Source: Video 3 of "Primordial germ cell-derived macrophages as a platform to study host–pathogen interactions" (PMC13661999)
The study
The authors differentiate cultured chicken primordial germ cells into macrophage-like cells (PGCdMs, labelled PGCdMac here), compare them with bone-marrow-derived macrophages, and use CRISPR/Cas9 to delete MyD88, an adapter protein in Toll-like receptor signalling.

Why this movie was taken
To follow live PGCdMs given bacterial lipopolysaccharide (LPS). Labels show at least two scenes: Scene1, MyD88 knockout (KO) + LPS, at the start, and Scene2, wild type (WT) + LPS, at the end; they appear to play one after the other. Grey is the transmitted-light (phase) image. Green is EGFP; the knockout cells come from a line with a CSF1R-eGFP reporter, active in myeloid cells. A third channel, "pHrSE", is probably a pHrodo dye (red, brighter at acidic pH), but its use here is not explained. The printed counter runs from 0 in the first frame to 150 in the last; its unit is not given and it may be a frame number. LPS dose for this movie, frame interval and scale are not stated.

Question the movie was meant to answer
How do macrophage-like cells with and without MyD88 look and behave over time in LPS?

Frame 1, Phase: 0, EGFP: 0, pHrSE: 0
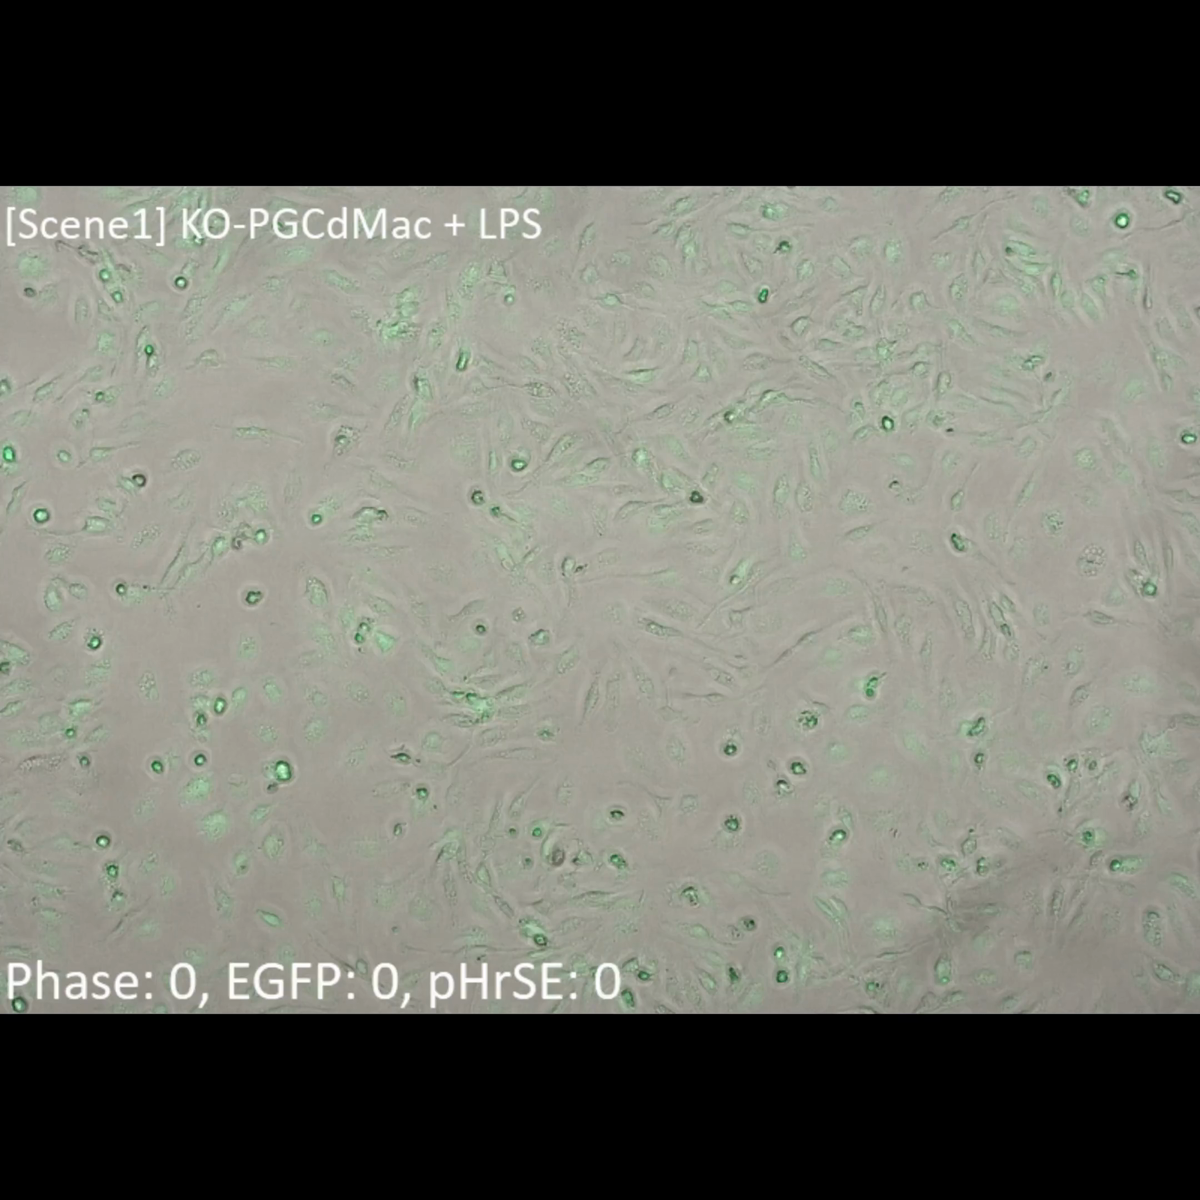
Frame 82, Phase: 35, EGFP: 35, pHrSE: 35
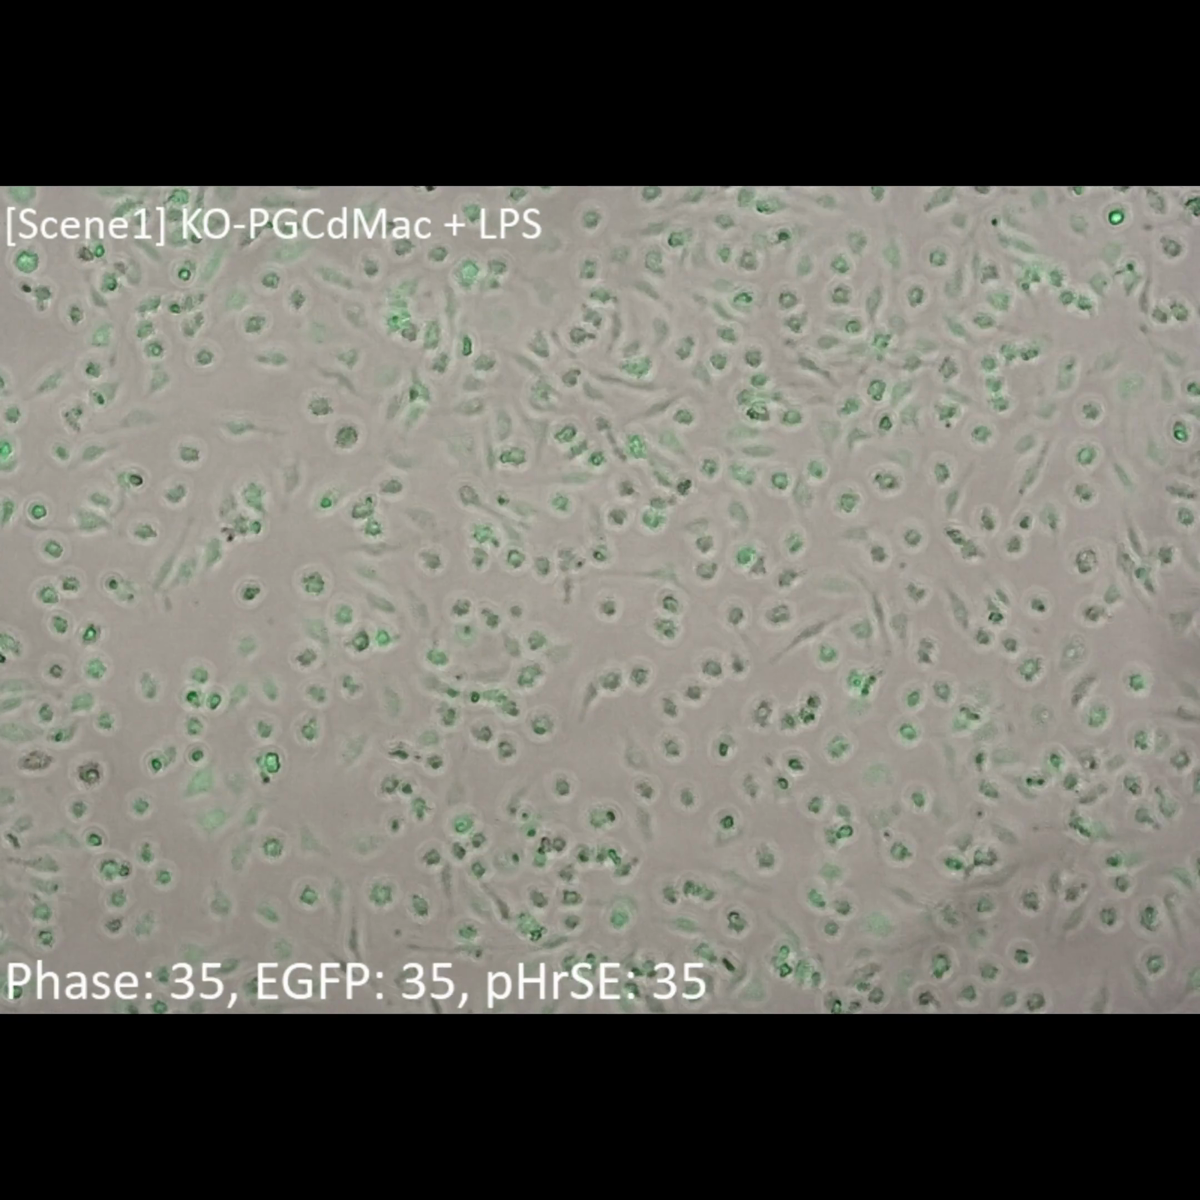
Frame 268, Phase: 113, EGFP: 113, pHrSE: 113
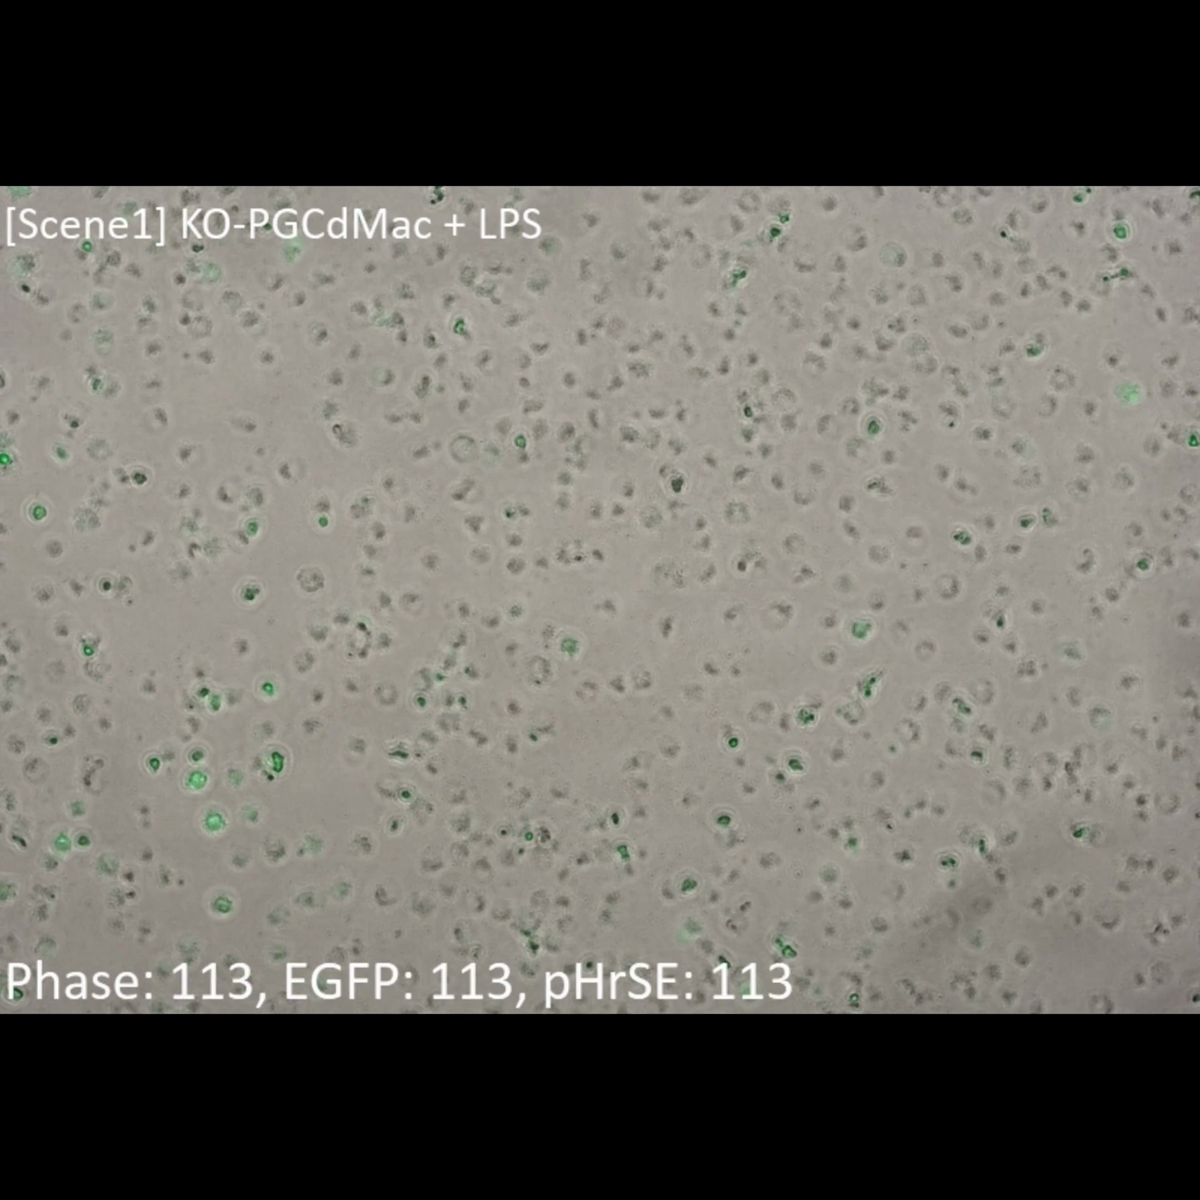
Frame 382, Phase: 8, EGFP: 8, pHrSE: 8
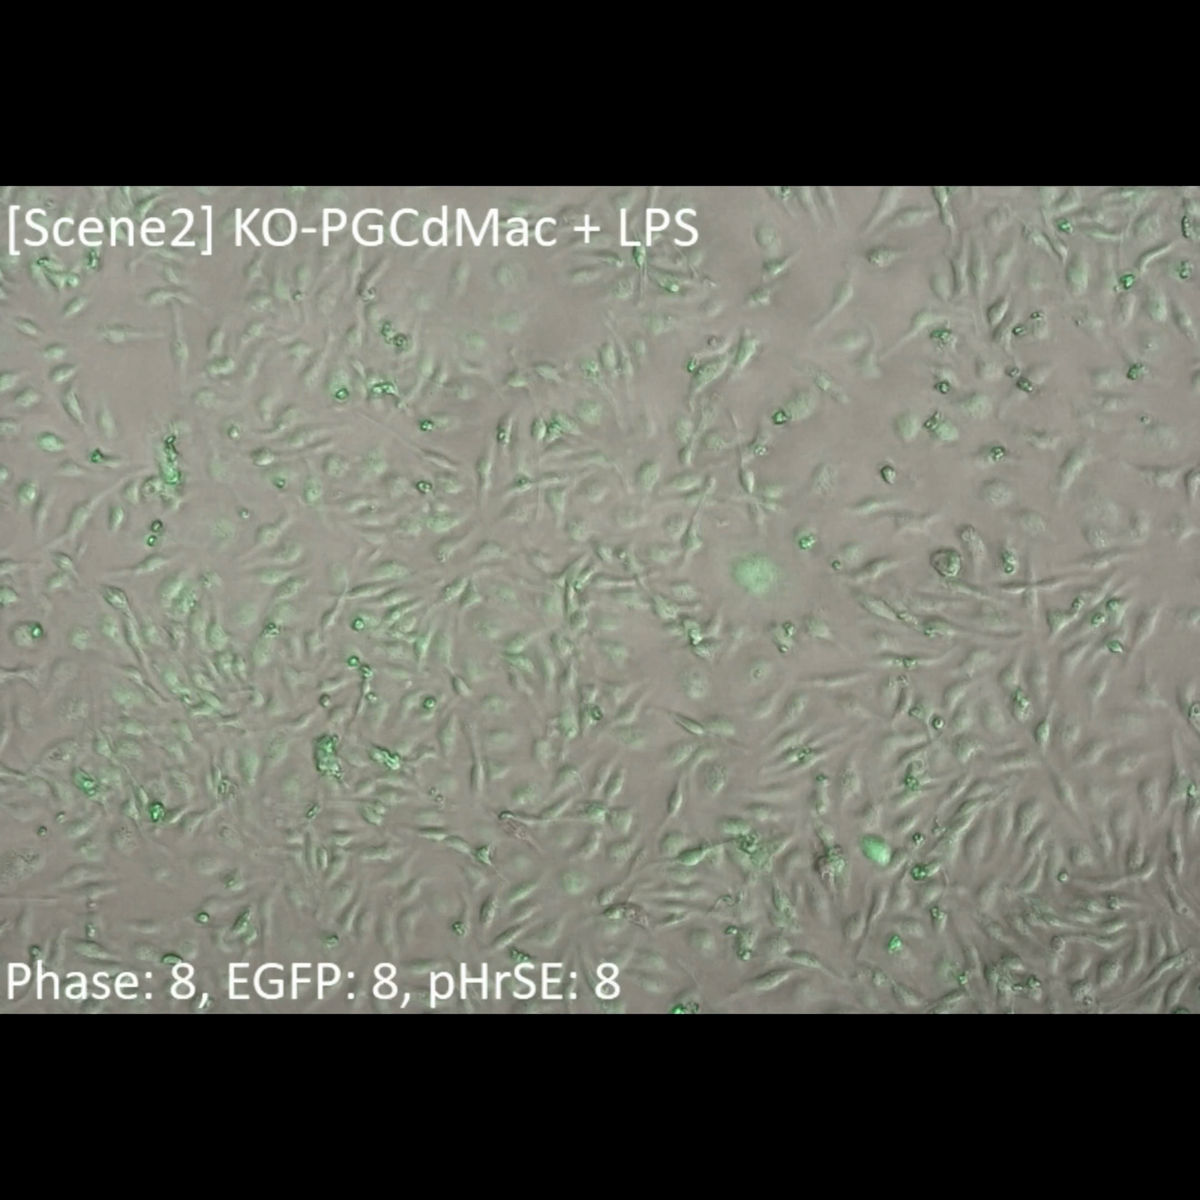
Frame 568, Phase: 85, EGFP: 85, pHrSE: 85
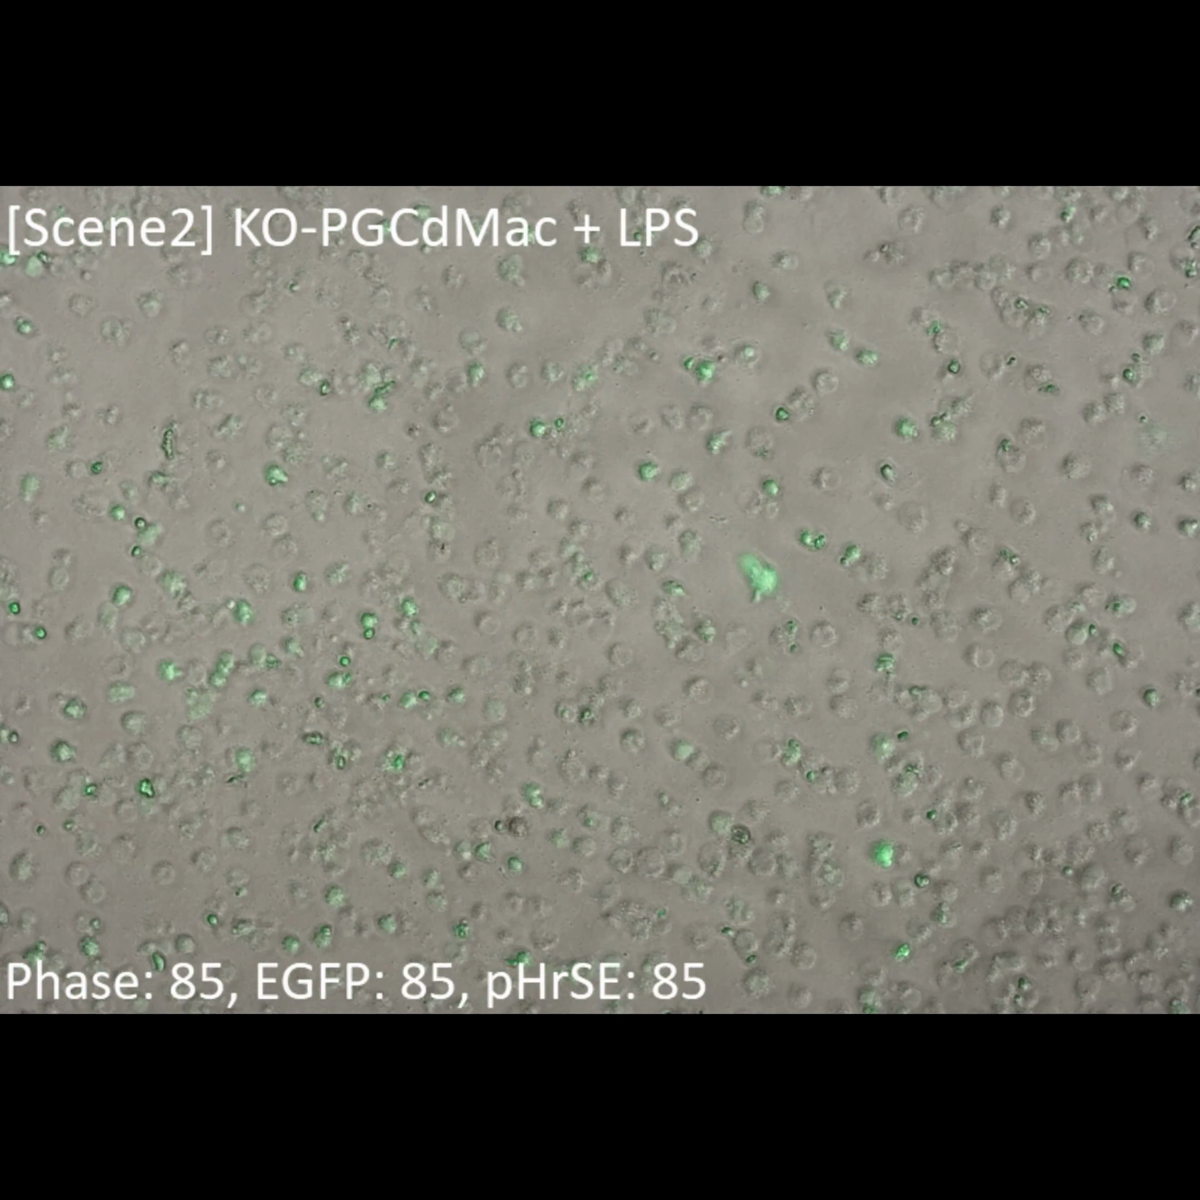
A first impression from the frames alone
A long sealed interval separates rounding from EGFP loss. Seen: cells round and become EGFP-bright by about 45-55, then lose EGFP and rim contrast mostly between about 58 and 90, leaving pale ghosts where they sat. Established: soluble EGFP is retained until the membrane becomes leaky. Inference: death has a contraction or detachment phase followed by membrane failure, as in apoptosis with secondary necrosis or a delayed lytic death. The population is more synchronous in rounding than in leaking, so the second step may be set by each cell's own state.

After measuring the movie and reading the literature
Dying knockout cells round first, leak later
In 782 of 791 tracked chicken macrophage-like cells lacking MyD88 and given bacterial LPS, rounding came at least 15 counter units before an abrupt loss of green protein, as expected if dying cells become leaky later; no dye was present to test the leak.

Untested first: this movie has no membrane-impermeant dye, caspase reporter or inhibitor, so whether the interval is sealed, and which death programme opens the membrane, cannot be decided here. I also saw no source figure image (39 refused).

What is seen: MyD88-knockout chicken macrophage-like cells start spread and faintly green. In LPS they contract into bright round bodies, remain so, then go pale where they lie. Of 899 tracks in two fields, 791 showed both events, and about 782 of those waited 15 or more counter units between them. Medians are 37.5 and 35 for rounding, 67.5 and 70 for EGFP half-loss; the per-cell lag is 32.5 in both fields. Rounding timed from phase contrast alone gives 32.5 and 30. EGFP is flat in the median during the wait, then usually falls within three acquisitions as the crisp rim goes. The counter unit is not stated, so I give no minutes.

What speaks against or limits it: 65 tracks never lost half their EGFP, 32 of them after rounding. Some cells lose EGFP slowly, and in some contrast falls first. Very short lags are under-detected by my smoothing. In the no-LPS control (Video2) the green object count does not fall, but 41-44% of control tracks still drop below half EGFP, from tracking loss or fading that I could not separate; with LPS 90-93% do, and 82% fall below a fifth against 19-21%.

The best explanation is apoptosis followed by membrane failure, about 75%. The paper reports cleaved caspase-3 in 30% of viable knockout cells and more annexin V/SYTOX late-apoptotic and dead cells, in other samples. A delayed lytic route remains possible.

The added inference, that the second step depends on each cell's state, is not established. Loss is more dispersed than rounding (SD about 15.5 against 9-10), but any variable delay broadens a later event. Loss time tracks rounding time, though part of that follows from loss having to come second. Neighbour coupling is at or below the chance limit and field gradients are weak.

The text I read reports rapid apoptosis with this movie but does not time the two steps. The sequence is known: in PMC5253725 soluble fluorescent protein is held through caspase activation and suddenly released 45 min to 3 h later. What is left as new is the cell type, the stimulus and the measured lag. This is an ordinary sequence well measured in two fields. Impermeant dye with a caspase reporter in one movie would settle it.

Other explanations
1. Primary lytic death (pyroptosis or necroptosis) with a rounded prelude: about 18%. For: abrupt loss, ghosts, and a few cells whose contrast falls before EGFP. Against: long contracted phase, caspase-3 and annexin V in the paper, no marked change of radial texture from 20 to 5 units before loss. No dye, so not excluded.
2. Photobleaching or display fading as the main cause: about 2%. Against: single-cell steps at different times, simultaneous contrast loss, some bright cells to the end, Video2 green object count kept. For: 41-44% of Video2 tracks fall below half, so some slow fading or tracking loss exists.
3. Focus change or detachment: about 2%. Against: asynchronous, sharp neighbours, ghosts remain in place.
4. EGFP quenching by acidification: about 3%. Against: residual near 0 and contrast collapse. Needs a dye or pH sensor.
5. Selection bias, a limit on the numbers rather than a rival cause: cells were picked while bright at counter 40, 50, 60, 75 or 90, and smoothing hides short plateaus, so very short lags are under-counted.

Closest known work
Nearest, opened: PMC5253725. Soluble FRET probe in living cancer cells is retained through caspase activation and then suddenly released in secondary necrosis, average interval 45 min to 3 h. Same: two steps and the same readout. Different: cell type, drugs, a caspase reporter. Left as new here: only the setting (MyD88-null chicken macrophage-like cells, LPS) and the per-cell lag distribution in counter units.
Opened: PMC5682879, single mouse macrophages, abrupt GFP loss 4-5 min after Sytox entry in pyroptosis; 41% of GSDMD-deficient cells round, shrink and bleb. Same readout, different death.
Opened: PMC6288192, apoptosis then secondary necrosis in Jurkat and THP-1 cells without need of GSDME.
Opened but little usable text: PMC8720079 (abstract).
Not opened: PMC10657445 (abstract), NINJ1 in secondary necrosis.
Two searches on chicken or PGC-derived macrophage MyD88/LPS death returned no other match than the source paper.

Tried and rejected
Fixed rounded-cell template tracker: called most cells round before the start and gave early rounding times; replaced by EGFP rise and checked with contrast. One tracking run returned nothing and was rerun; a first shape script failed and was rerun. Spatial waves of leakage: neighbour correlation after detrending 0.12 (chance limit 0.12) and 0.02 (0.11), so not shown, scene 1 borderline. Ghost ballooning: edge contrast falls, no large consistent radius growth. Fixed delay from LPS addition: disfavoured by the slopes, but LPS addition time is not shown. A minimum delay: withdrawn as a firm result because smoothing under-detects short plateaus. Dye entry, caspase activity and inhibitors: cannot be run on these files.

